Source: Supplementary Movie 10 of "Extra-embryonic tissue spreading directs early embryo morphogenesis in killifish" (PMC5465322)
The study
The authors image living embryos of the annual killifish Austrolebias nigripinnis during epiboly, when cell layers spread from the animal pole over the egg. They ask how the embryonic deep cell layer (DCL; small, separate cells) spreads, and how this relates to the enveloping cell layer (EVL), the thin extra-embryonic epithelium of large polygonal cells lying above it.

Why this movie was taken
It tests a mild reduction of the adhesion protein E-cadherin. The embryo was injected at the one-cell stage (per the caption) with a low dose of e-cad morpholino. It expresses lifeact-GFP, which labels F-actin; the look-up table is inverted, so stronger signal is darker. Single panel, animal pole view, confocal z-stack maximum projection, so both layers appear in one plane. One image every 10 min for 24 h, from late blastula to 60% epiboly (about 48 to 72 h post-fertilization in the paper's staging). Embryos are filmed inside the chorion and can rotate. Scale bar 250 µm.

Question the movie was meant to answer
With E-cadherin mildly reduced, how are the DCL cells distributed relative to the EVL cell borders over time?

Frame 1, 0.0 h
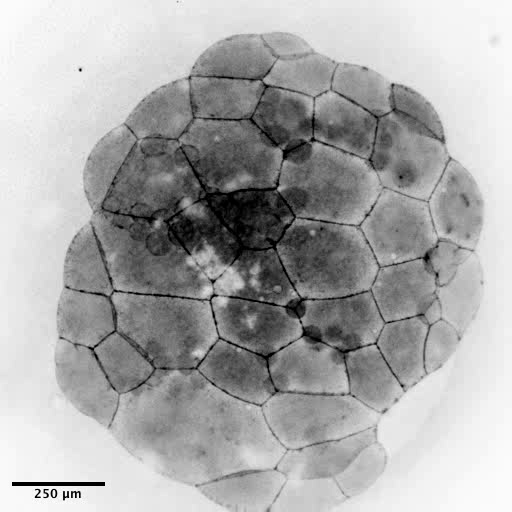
At late blastula, the killifish blastoderm is still a cap on the yolk. The EVL is already a continuous epithelium: its large polygonal cells, many around 200 µm across, meet along nearly straight junctions rich in F-actin, as expected for a sheet under tension. The marginal cells bulge outward, giving the cap a scalloped edge, and the yolk beyond is uncovered. As epiboly proceeds, the EVL should flatten and spread toward the vegetal pole.

Beneath it, the DCL cells will form the embryo. Those I can make out are smooth, rounded bodies of roughly 50–60 µm, without clear protrusions, so they have probably not begun active migration. They are few and unevenly spread: several sit on or beside EVL junctions and vertices, others under cell interiors. The two darkest central EVL cells, about 170–180 µm across, may simply carry more reporter in a compact, unstretched cell, or they may overlie deep cells hidden by their signal. Because the projection merges the layers, overlap with a border does not prove attachment to it.

In zebrafish, E-cadherin is needed for deep-cell epiboly, and one of two proposed roles is attaching deep cells to the EVL (PMC2700972). If DCL cells here use such adhesion to grip EVL borders, a mild knockdown should loosen that association without destroying the epithelium, and the EVL junctions do look intact.

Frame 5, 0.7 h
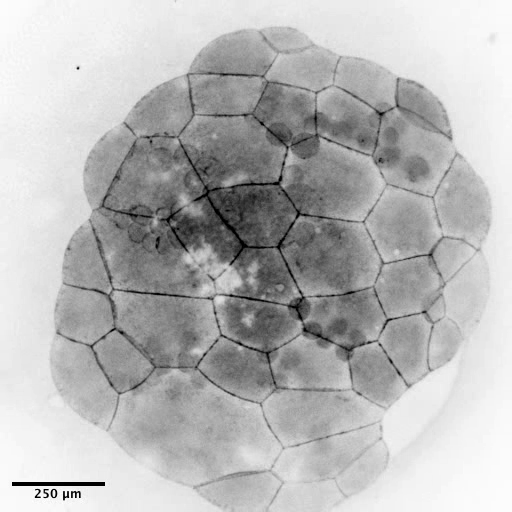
The deep cells are shifting only locally beneath a nearly stable EVL. Lifeact signal falls in every EVL cell, by about 15–18% in most and 20% in the darkest central one, so this fading is mainly tissue-wide dimming (bleaching or settling of the embryo) and gives no evidence that a deep-cell pile is dispersing. As the overlying signal thins, rounded deep cells under neighbouring EVL cells become easier to see.

Toward the margin, one deep cell comes to straddle an EVL junction and its neighbour lies more squarely across the next one, yet others stay under EVL cell interiors, so border contact is at most partial. Small actin-rich spots come and go on several deep cells, possibly early cortical activity; I see no sustained protrusions.

The EVL keeps its neighbours and its straight junctions and spreads only slightly. A small marginal cell's curved borders straighten, probably as tension rebalances. Mild E-cadherin reduction has therefore left the epithelium cohesive so far.

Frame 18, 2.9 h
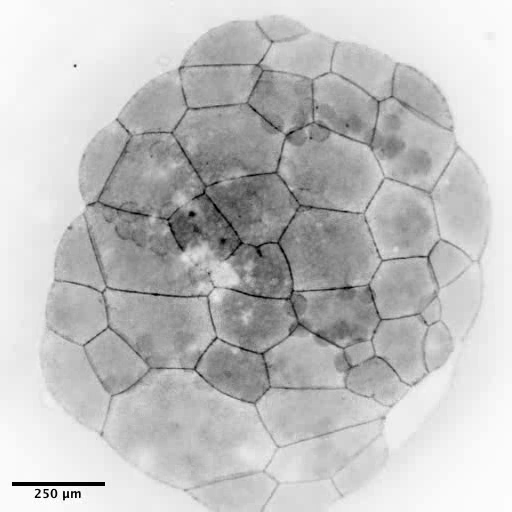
The EVL is contracting its cortex in a chain of neighbouring cells while the deep cells redistribute only a little. Between 1.5 and 1.8 h, an EVL cell near the margin rounds up, becomes lobed and pinches off a small compartment behind an F-actin-lined border; the larger part then settles back among its neighbours. This is an attempted, very unequal cytokinesis, and whether the two parts are truly separate cannot be told from cortical F-actin.

Closer to the centre, one EVL cell flashes several discrete F-actin foci at 1.3 h that are gone 10 min later, with a weaker flash at 2.2 h. Its border then bows outward with an actin-rich notch from about 2.5 h. The cell below it shows faint foci at 1.5 h, becomes lobed and notched by 1.7–2.2 h, then smooths without gaining a junction. A third cell flashes a focus at 2.0 h and more at 2.9 h. Foci, then buckling, then recovery suggest mitotic cortical contraction with failed cytokinesis, which the authors' Movie 7 caption describes as physiological in this species; without a nuclear marker I cannot confirm it here.

Several deep cells persist at EVL junctions and vertices, while others remain under cell interiors. Mild E-cadherin reduction therefore has not abolished border association, and the EVL stays continuous.

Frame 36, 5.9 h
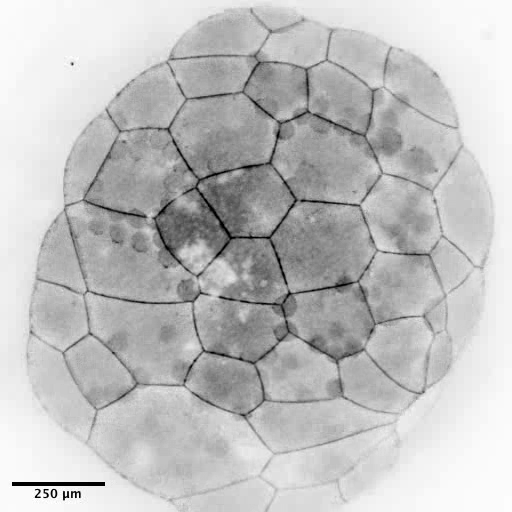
The EVL cells go through contraction cycles without adding cells. The central cell that showed foci at 2.9 h contracts, its borders buckle by 3.4 h and straighten by about 4.0 h. A cell nearer the margin follows: foci at 3.2–3.5 h, a deeply lobed outline from 3.7 to 4.7 h, then a single smooth polygon by 5.2 h. The very large marginal cell flashes many foci at 3.2 h and again at 4.0–4.2 h, and others flash or notch briefly. Near the margin, the border that had cut off a small compartment is still present at 3.2 h and gone by 3.5 h, leaving one outline: the furrow regressed, or the two parts fused. This sequence favours mitosis with failed cytokinesis, which would make large multinucleate or polyploid cells, but nuclei are not visible. The authors' Movie 7 caption describes such events as physiological, so they need not result from low E-cadherin.

The EVL spreads modestly. Its margin is still scalloped, and the epithelium stays cohesive.

Beneath it, two deep cells now straddle one junction and another settles beside a vertex, while a row formerly along a border lies under the cell interior. Border association therefore persists but is incomplete, which weakened adhesion could explain but does not require.

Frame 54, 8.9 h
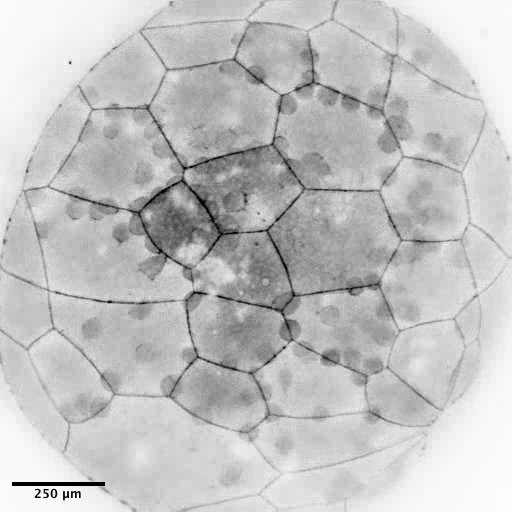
The deep cells are now associating more with EVL borders. The row I saw away from a border at 5.9 h comes back to meet it by 8.4–8.9 h, so that displacement was not lasting detachment. Other deep cells line up beneath a neighbouring chain of junctions, and cells previously under an EVL interior come to straddle its edge. More rounded cells are distinct overall, through dispersal, division or thinning of the overlying layer.

Beside the small central EVL cell, one deep cell becomes angular from about 6.2 h and spreads into a fan with a ragged free edge by 7.9 h; another, under a different EVL cell, is similarly angular and fringed. These are the first convincing protrusions. Active crawling, with stronger grip at borders, probably contributes, though moving junctions could also collect cells. Several cells stay under interiors, so the mild knockdown leaves attachment at least partly working.

The EVL expands strongly: central cells gain 20–45% in area, the small central cell only about a tenth, and the margin becomes smooth and rounded. Fine actin-rich specks appear from about 7.2 h next to a deep cell under one central EVL cell and persist. They are smaller and longer-lived than the earlier foci, and no border buckles or forms, so this is not another contraction cycle.

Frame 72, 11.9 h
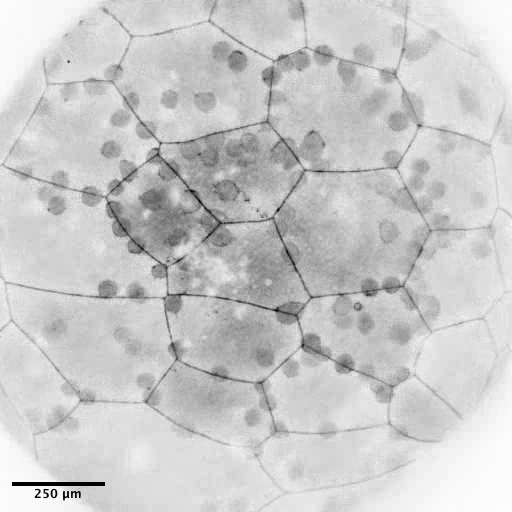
The deep cells are now visibly exchanging between EVL borders, so their attachments look adhesive but reversible. The fan-shaped deep cell beside the small central EVL cell narrows into a trailing tail at 9.4 h, detaches and rounds up by 9.9 h, then crosses beneath the neighbouring EVL cell and reaches its opposite junction by 11.9 h. A nearby protrusive cell takes the other route, joining the small cell's border by 9.4 h, and a row persists along that edge. Near the top of the group, two cells come off a junction into an EVL interior. Such in-and-out movement is also described in normally developing embryos (the authors' Movie 3), so exchange alone does not report low E-cadherin; it could still shorten these contacts.

The EVL spreads at its fastest so far: the small central cell, which had lagged, gains about two-thirds in area and its neighbours 35–55%. It also loses much of its dense signal, as expected if the same reporter is stretched over more membrane. Deep cells become distinct beneath it and its mottled neighbour, so hidden deep cells are being revealed, although some may also have moved in. The EVL remains continuous, and I see no new junctions or contraction cycles.

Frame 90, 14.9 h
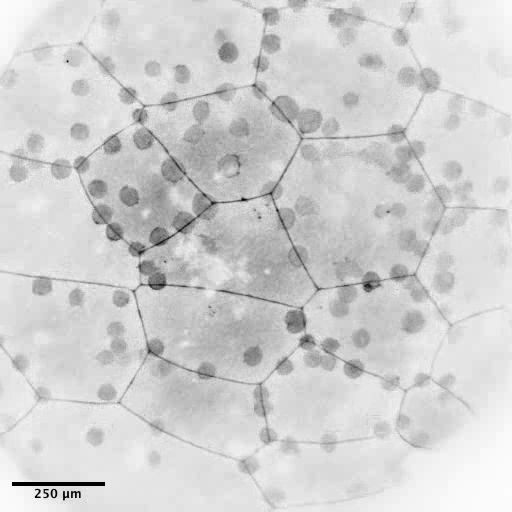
The deep cells are gathering along the borders of the small central EVL cell, but the association remains incomplete. One deep cell leaves this cell's interior for its lower border by about 13.9 h, and another comes across from the neighbour beneath, so by 14.9 h cells line much of its outline while at least one stays inside. In the adjoining mottled cell, a cluster loosens. Two members reach the upper junction; others, including an actin-rimmed cell with small spikes or blebs, remain under the interior. Across the central EVL cells, about two-thirds of deep cells touch a border at 14.9 h, against about 44% expected from random placement, so border preference is real but partial.

Contacts still shift. A deep cell spread along a long junction rounds up and slides around a vertex onto a short one at 14.4–14.9 h, whereas a row on another border slips partly off it. This fits functioning, reversible adhesion, though E-cadherin's contribution cannot be isolated here.

Deep cells have begun dividing: an elongated doublet appears beneath one EVL cell at about 12.4 h, and in another a round interior cell becomes two smaller ones within 10–20 min at 13.3–13.5 h. Both are away from borders.

The small EVL cell widens by about a fifth and its neighbours by about 15%, keeping their arrangement without renewed contraction.

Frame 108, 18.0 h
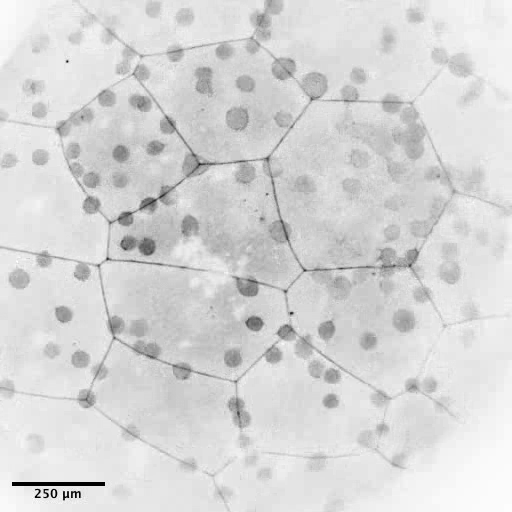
The deep cells keep dividing, now beside the EVL borders too. Under the small central EVL cell, a deep cell straddling the upper junction at 14.9 h shifts inside by 15.9 h and rounds up. By 17.0 h it is a pair of smaller cells; one daughter is back at the junction by 18.0 h, the other still inside. At least one other doublet forms nearby. Loss of grip may accompany mitotic rounding, so not every departure need reflect reduced E-cadherin, although here the cell left the border before it visibly rounded.

Two more deep cells leave a short neighbouring junction, meet and drift as a touching pair into the EVL interior; both were already separate cells, so this is not a division. A row persists on the lower junction, and one wedge-shaped cell keeps hold of a vertex throughout, showing some contacts last for hours. About 57% of deep cells now touch a border, down from about 65% at 14.9 h. The chance level falls too, from about 44% to 40%, as EVL cells enlarge, so much of the decline follows from geometry rather than weaker grip.

The EVL cells, the small one included, gain 20–30% in area, or about a tenth in width, and their junctions remain continuous.

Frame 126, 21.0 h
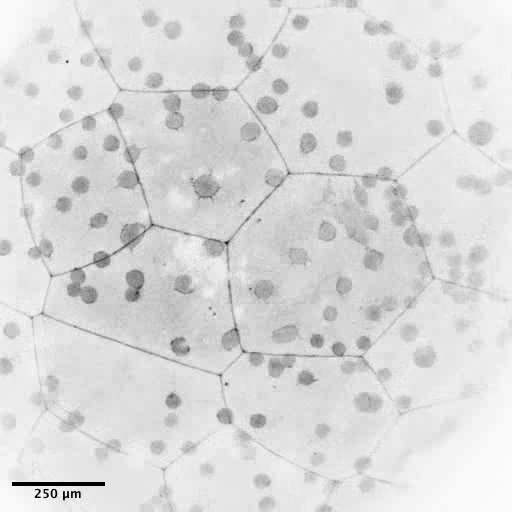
The deep cells are losing one junctional row while regrouping elsewhere, so contacts with EVL borders look turned over rather than uniformly lost. Of three cells on the lower junction of the small EVL cell, two slip beneath the adjoining EVL cell by 20–21 h and join deep cells there, forming a trio and a doublet; one stays on the border. On that adjoining cell's opposite side, a deep cell straddles the junction, crosses it and is clear by about 20.6 h. Meanwhile others collect along the lower edge of the large neighbouring EVL cell. Overall about half of the deep cells touch a border, against just over a third by chance.

Protrusive activity rises gradually. A large interior cell that was smooth at 18.0 h puts out short F-actin spikes from about 18.3 h, lengthens them into a radial fringe by 19.4–20.8 h as its body becomes fainter and irregular, then rounds and darkens at 21 h with only short spikes left. A smaller cell becomes spindle-shaped with processes at both ends around 20 h before rounding. The early spikes on a spread body are probably filopodia, like those that precede movement in the authors' Movie 6; the short ones left on the rounded cell could be retraction fibres.

The EVL junctions stay continuous while several cells widen by about a tenth.

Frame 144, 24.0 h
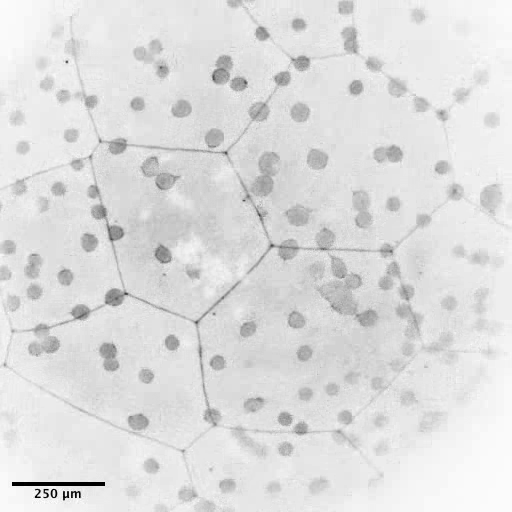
The deep cells end the movie still trading places on EVL borders, so their adhesion remains functional but reversible. Along one side of the EVL cell holding the formerly spiky deep cell, a protrusive cell that had moved inside returns to the junction by 23 h, and three cells line it at 24 h. A spiky neighbour slips off into the adjoining interior, and two cells leave the upper junction. On the next border, a cell beside the vertex retracts its fringe and rounds up without letting go, so some contacts last hours.

The large spiky cell loses its last spikes by about 21.8 h, stays round and dark, becomes a doublet by 22.3–22.5 h and then two separate cells, one briefly spiky. It therefore withdrew its protrusions for mitosis. Its spikes began about four hours before division, too early to be only retraction fibres, so most were probably filopodia; the spiky daughter suggests protrusion resumes soon after division.

The EVL borders lengthen by somewhat under a tenth and remain continuous. At 24 h about half of the deep cells under the central EVL touch a border, against about a third expected by chance. In the unmanipulated embryo of the authors' Movie 1, about two-thirds do so at its end, also at 60% epiboly. The difference is in the direction expected for weakened adhesion, but rests on one embryo each.

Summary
The EVL grows mainly by stretching its cells: central cells widen from about 170–200 µm at 0 h to 400 µm or more by 24 h, while their F-actin-rich junctions stay mostly straight and continuous. Until about 5 h several EVL cells flash F-actin foci for about 10 min, buckle and recover without adding cells; one near the margin pinches off a compartment whose border vanishes by 3.5 h. The sheet then spreads strongly, fastest around 8.9–11.9 h, and its signal thins.

Deep cells start few and rounded, some at borders and some inside. From about 6–8 h a few send out clear protrusions. By 8.9–14.9 h many lie along EVL junctions, yet individuals detach, cross beneath an EVL cell and reach another junction. From about 12–13 h deep cells visibly divide, and they become smaller and more numerous. By 24 h they are dispersed, with rows on several junctions and many cells inside. Crawling and reversible adhesion probably drive this exchange, while EVL stretching, division and embryo rotation also change what is in view.

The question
With E-cadherin mildly reduced, deep cells occupy both EVL borders and interiors, and exchange between them. Under the central EVL cells, the fraction touching a border is about 63–65% at 11.9–14.9 h, 57% at 18.0 h, 52% at 21.0 h and 49% at 24.0 h. Random placement would give about 49–44%, 40%, 36% and 33%, so a border preference of roughly 1.3–1.5 times chance survives, and much of the fall follows from EVL cells enlarging. In the unmanipulated embryo of the authors' Movie 1, contact is about 87% midway and also falls, to 65% by 60% epiboly. At similar chance levels, contact is lower in the knockdown: about 63–65% against 76–87% when chance is 42–49%, and 57% against 65% near 40%. This fits weakened, not abolished, border association. It is one embryo each, measured by different segmentations, and projection overlap does not prove contact, so more embryos are needed to attribute it to the knockdown.

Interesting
EVL cells buckle and recover without dividing (1.3–5 h). This is probably failed cytokinesis, producing large polyploid or multinucleate cells. The authors' Movie 7 caption describes such events as physiological, so they are probably not caused by low E-cadherin. Confidence is moderate, since nuclei are unseen. Imaging a nuclear marker with lifeact in uninjected and morphant embryos would test it.

Deep cells can leave a border before dividing (14.9–17.0 h), and a spiky interior cell withdraws its protrusions, rounds up and becomes two (18.3–22.5 h). Division may therefore scatter cells independently of E-cadherin level. I am fairly confident of the divisions, less so of their causing detachment. Tracking nuclei and measuring dwell times with mitosis blocked would test this.

Some deep cells hold an EVL vertex for hours (14.9–18.0 h and near the end) while others slide along junctions. Vertices may concentrate adhesion or tension. Confidence is low, with few examples. Tagged E-cadherin, laser cutting of junctions near vertices, and comparing dwell times at vertices and mid-junction would test it.

